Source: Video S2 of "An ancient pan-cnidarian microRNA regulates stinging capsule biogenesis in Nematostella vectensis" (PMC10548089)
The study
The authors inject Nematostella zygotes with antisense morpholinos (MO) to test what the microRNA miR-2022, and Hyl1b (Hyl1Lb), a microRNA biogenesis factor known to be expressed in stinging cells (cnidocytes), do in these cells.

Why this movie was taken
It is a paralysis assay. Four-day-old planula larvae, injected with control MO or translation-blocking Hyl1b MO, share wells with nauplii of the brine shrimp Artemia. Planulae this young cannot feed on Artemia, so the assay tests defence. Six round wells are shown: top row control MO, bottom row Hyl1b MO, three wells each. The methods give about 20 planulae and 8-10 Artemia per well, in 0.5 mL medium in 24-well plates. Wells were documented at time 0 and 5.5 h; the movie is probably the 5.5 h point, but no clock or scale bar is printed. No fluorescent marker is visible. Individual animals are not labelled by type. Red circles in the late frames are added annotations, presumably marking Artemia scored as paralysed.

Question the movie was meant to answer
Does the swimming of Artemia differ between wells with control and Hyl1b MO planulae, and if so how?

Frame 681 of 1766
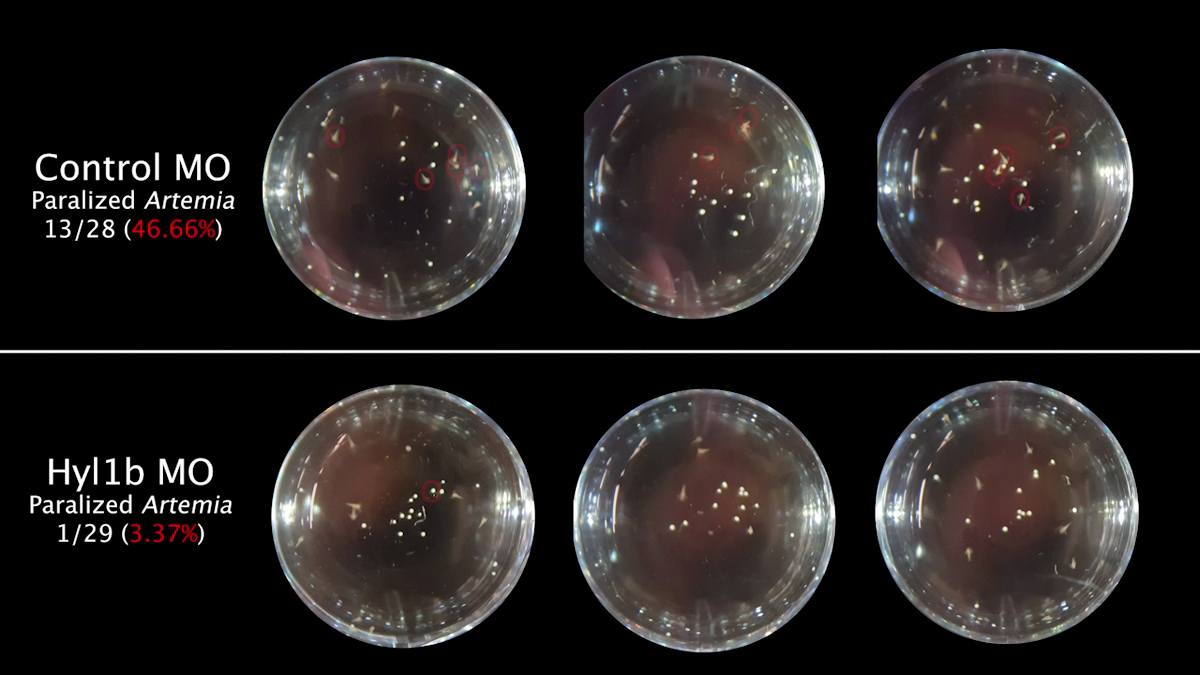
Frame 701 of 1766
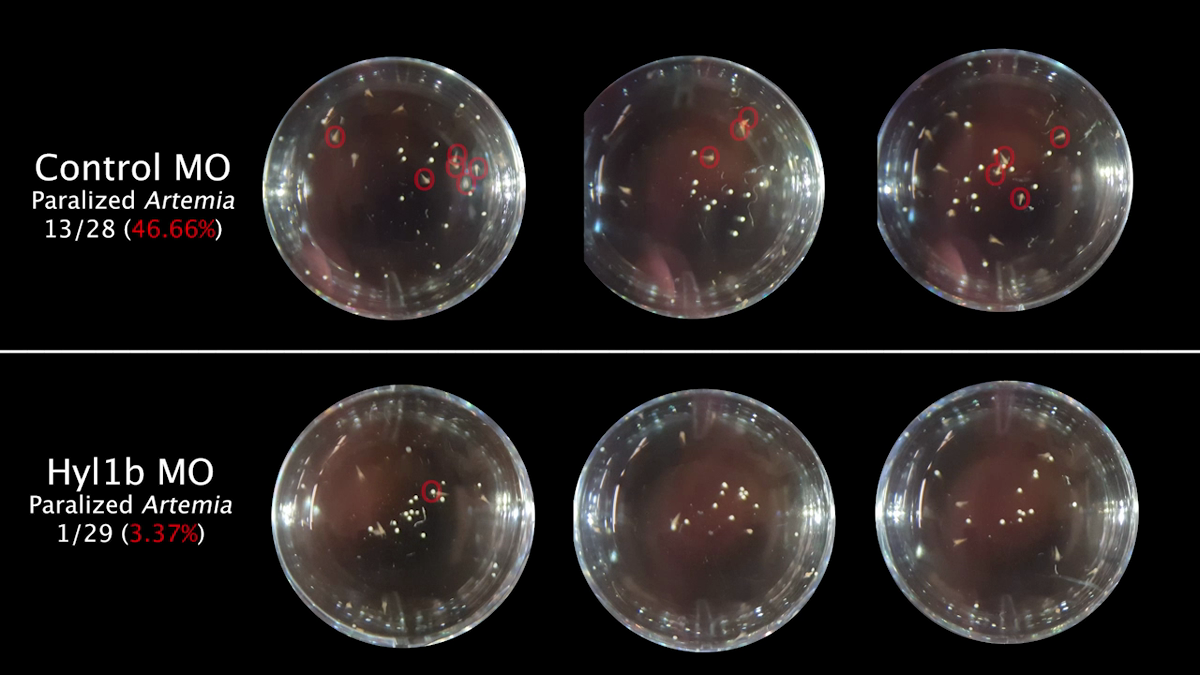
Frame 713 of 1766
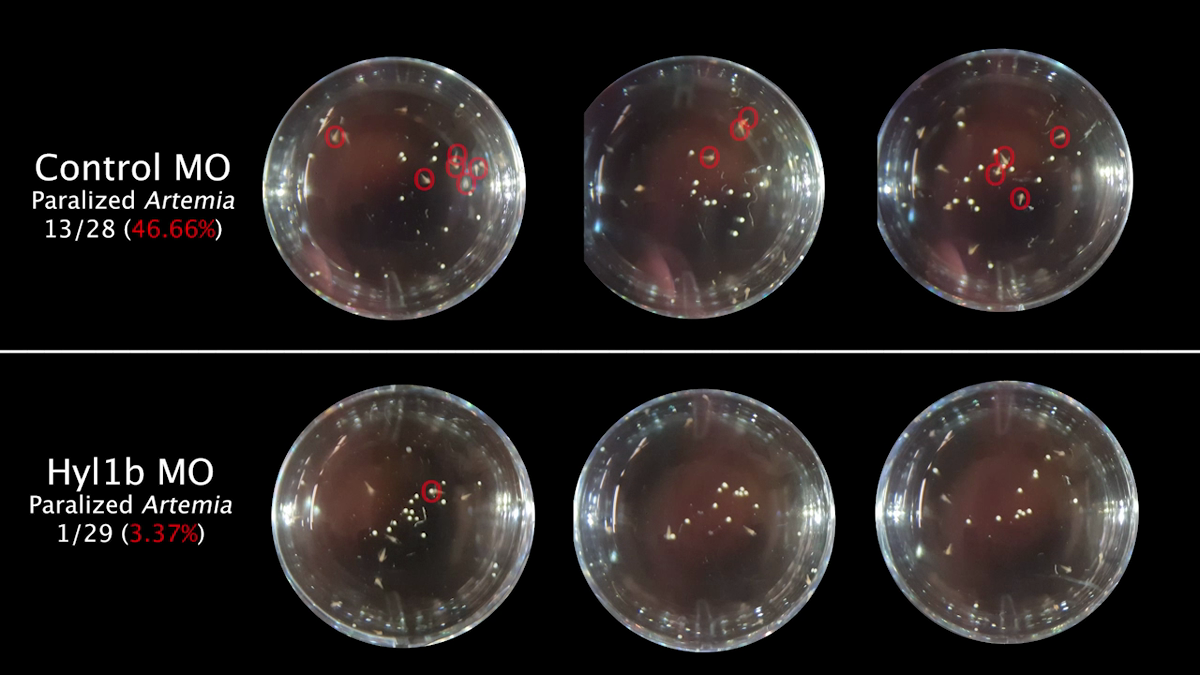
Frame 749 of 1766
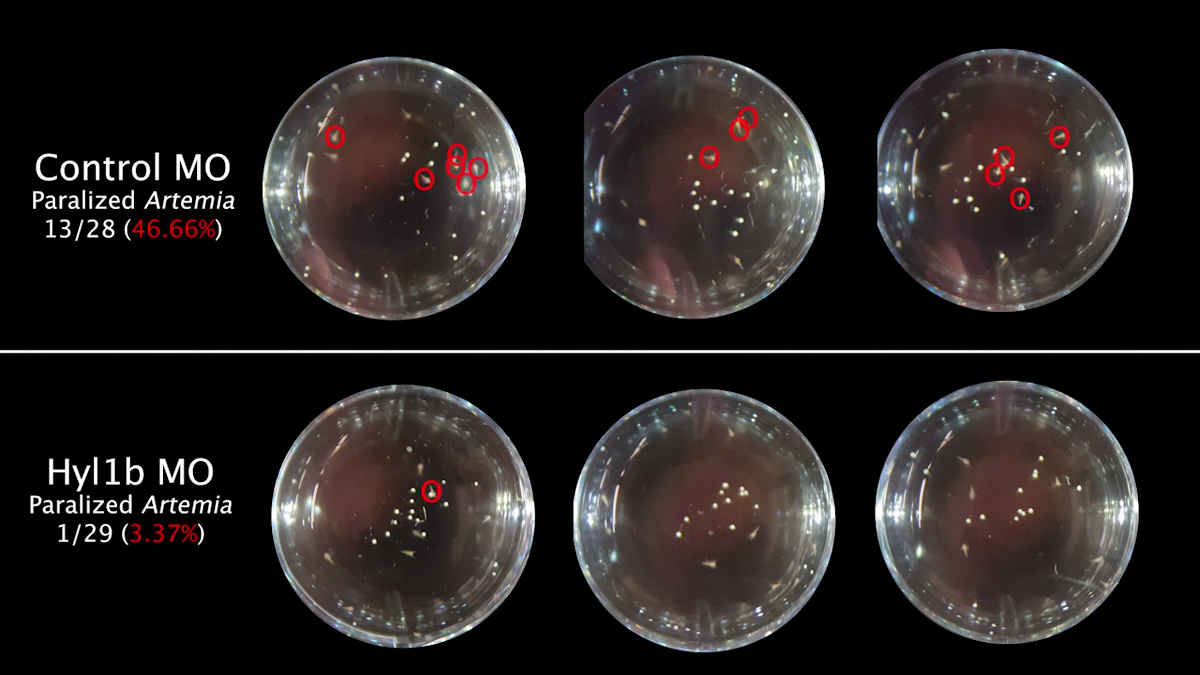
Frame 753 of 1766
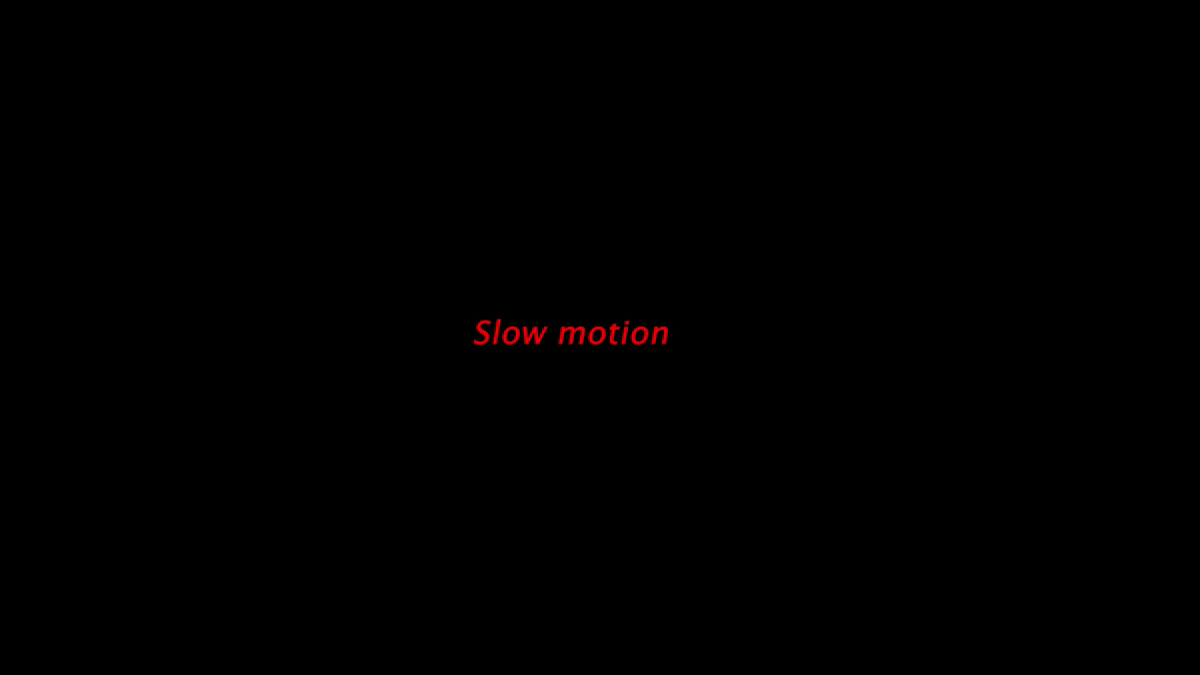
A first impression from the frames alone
The only scored knockdown paralysis seems to begin during the clip, so it may be a transient hold rather than established paralysis. Seen: the nauplius later held at the circled planula rows in under its own power, stops with its front end on the larva, swings its tail round and then barely moves. No other Hyl1b MO nauplius is circled. Inference: if this is the scored animal, the knockdown wells held no scored paralysed nauplius at the start of the clip, after 5.5 h together, yet one capture appears within a very short recording. If every such capture led to lasting paralysis at a steady rate, many paralysed animals should already be present. Either this was a lucky coincidence, or knockdown larvae often hold nauplii briefly (adhesive tubules, mucus) and then lose them because little effective venom enters. The knockdown would then separate holding from paralysing, and 1/29 could overstate lasting paralysis.

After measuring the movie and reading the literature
The one knockdown 'paralysis' starts during the clip
The only brine shrimp counted as paralysed in the Hyl1b-knockdown wells (1 of 1) is still swimming when the few-second clip begins and stops against an anemone larva near its end, while all 33 counted shrimp in control wells of two movies are already in place at the start; whether the late stop lasts cannot be told.

What cannot be settled comes first: the clip ends a fraction of a second after the nauplius goes still, so neither lasting paralysis nor release can be tested, and my attempt to count contacts failed its positive control.

Nematostella larvae sting brine shrimp nauplii that bump into them. The paper counts nauplii paralysed after 5.5 h; this movie prints 13/28 for control and 1/29 for Hyl1b knockdown. The question is when that one animal stopped.

It stops on camera. The slow section is the same footage at one fifth speed, some 6 s in all if 25-30 fps. No nauplius is at the circled spot early on. It rows in, meets the larva at slow frames 1504-1531, stays front-on, swings its tail by about 100 degrees and holds its axis within 2 degrees from 1714 to 1762. Local motion falls from about 5 to 1.3, still above eight of nine control boxes. The editors withhold this circle from the replay's first circle display while showing the control circles, which suggests, but does not prove, that they knew it arrived late.

The scored controls are different: 13 of 13 here and 20 of 20 in the sister movie are in place from the start. Of three scored miR-2022 knockdown nauplii, one swims in mid-clip and stops with no larva visibly touching it, one spins throughout, one is still. An uncounted Hyl1b nauplius also turns almost on the spot, which speaks against a simple 'stays in place' rule.

So the observation holds for one animal. That no scored paralysed nauplius was present in the Hyl1b wells at the start is seen. That the stop is a transient, venom-poor hold is not: no release is seen, and the sister movie's late arrival involves no visible larva. The rate argument fails if the clip was chosen to include the event. Wild-type planulae paralyse nauplii within minutes, and cnidocytes are reduced rather than absent in the morphants, so an ordinary late sting fits as well.

The most economical account is a scoring window: animals not swimming off late in a short clip were counted, capturing established casualties in control wells and borderline ones in knockdown wells. The paper gives no immobility criterion in the passages I read, and Figs 1E and 3E show only means. The paper's main contrast is not weakened. Deciding the matter needs footage beyond the clip, or held nauplii followed for minutes.

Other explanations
1. Genuine late sting giving lasting paralysis, about 30%. For: head contact, one body swing, then axis steady within 2 degrees; wild-type planulae paralyse fast (3 of 8 in 10 min); cnidocytes are reduced, not absent, in Hyl1b morphants (0.40, 0.33, 0.21% against 0.57-0.59%). Against: catching the only event of 5.5 h in ~6 s is unlikely unless the clip was chosen for it, which is possible.
2. Transient, venom-poor holding (the first reader's proposal), about 10%. For: if the clip is typical and captures last, many still animals should exist; one event gives a 95% lower bound of ~0.025 per clip, or roughly 70-90 captures in 5.5 h (my arithmetic, void if the clip was selected). Against: 0 of 1 holds is seen to release; the late arrival in mmc4 involves no visible larva; spirocytes are described in polyp tentacles and I found nothing on adhesive cells in planulae.
3. Ordinary pause, snagging, or overlap in projection, about 5%. For: mmc4 well 1. Against: head and planula stay together through a ~100 degree tail swing.
4. Splice or replay artefact: not supported; the two versions match frame by frame.

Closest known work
Nearest: PMC5832418 (opened): same lab and assay with wild-type 4-day planulae; 3 of 8 nauplii paralysed or dead in 10 min, 7 of 8 in 90 min, nematocysts in the cuticle, Video 1 captioned as rapid paralysis after contact. Same: contact then immobility. Left as new: one such stop in a Hyl1b morphant well, and that the scored knockdown animals were not all established casualties. PMC10548089 (source, opened): scores the animal, no timing. PMC6161364 (opened), PMC10936874 (opened), PMC9935875 (opened): in the passages read, no hold-versus-paralysis test with planulae. PMC5584322 and PMC11193195: seen in search listing only, not opened.

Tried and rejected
Contact count in Hyl1b wells: 32, 9 and 9 apparent contacts, none of 40 frames or more, but the detector missed the known 47-frame hold, so these numbers are not used. Automatic tracking lost the animal at the planula. Matching the title still to the slow section failed because the still is shifted; compared by eye. A different, already still scored animal: none at the circle, none evident in temporal medians; a crumpled uncircled form in miR-2022 MO well 2 may be a moult or carcass. Motion index in mmc4 is confounded by camera shift and circles: one control box reaches 2.83, so it is not used to rank animals. Fisher 0/33 against 2/4, p = 0.009, is post hoc with shared wells: descriptive only.

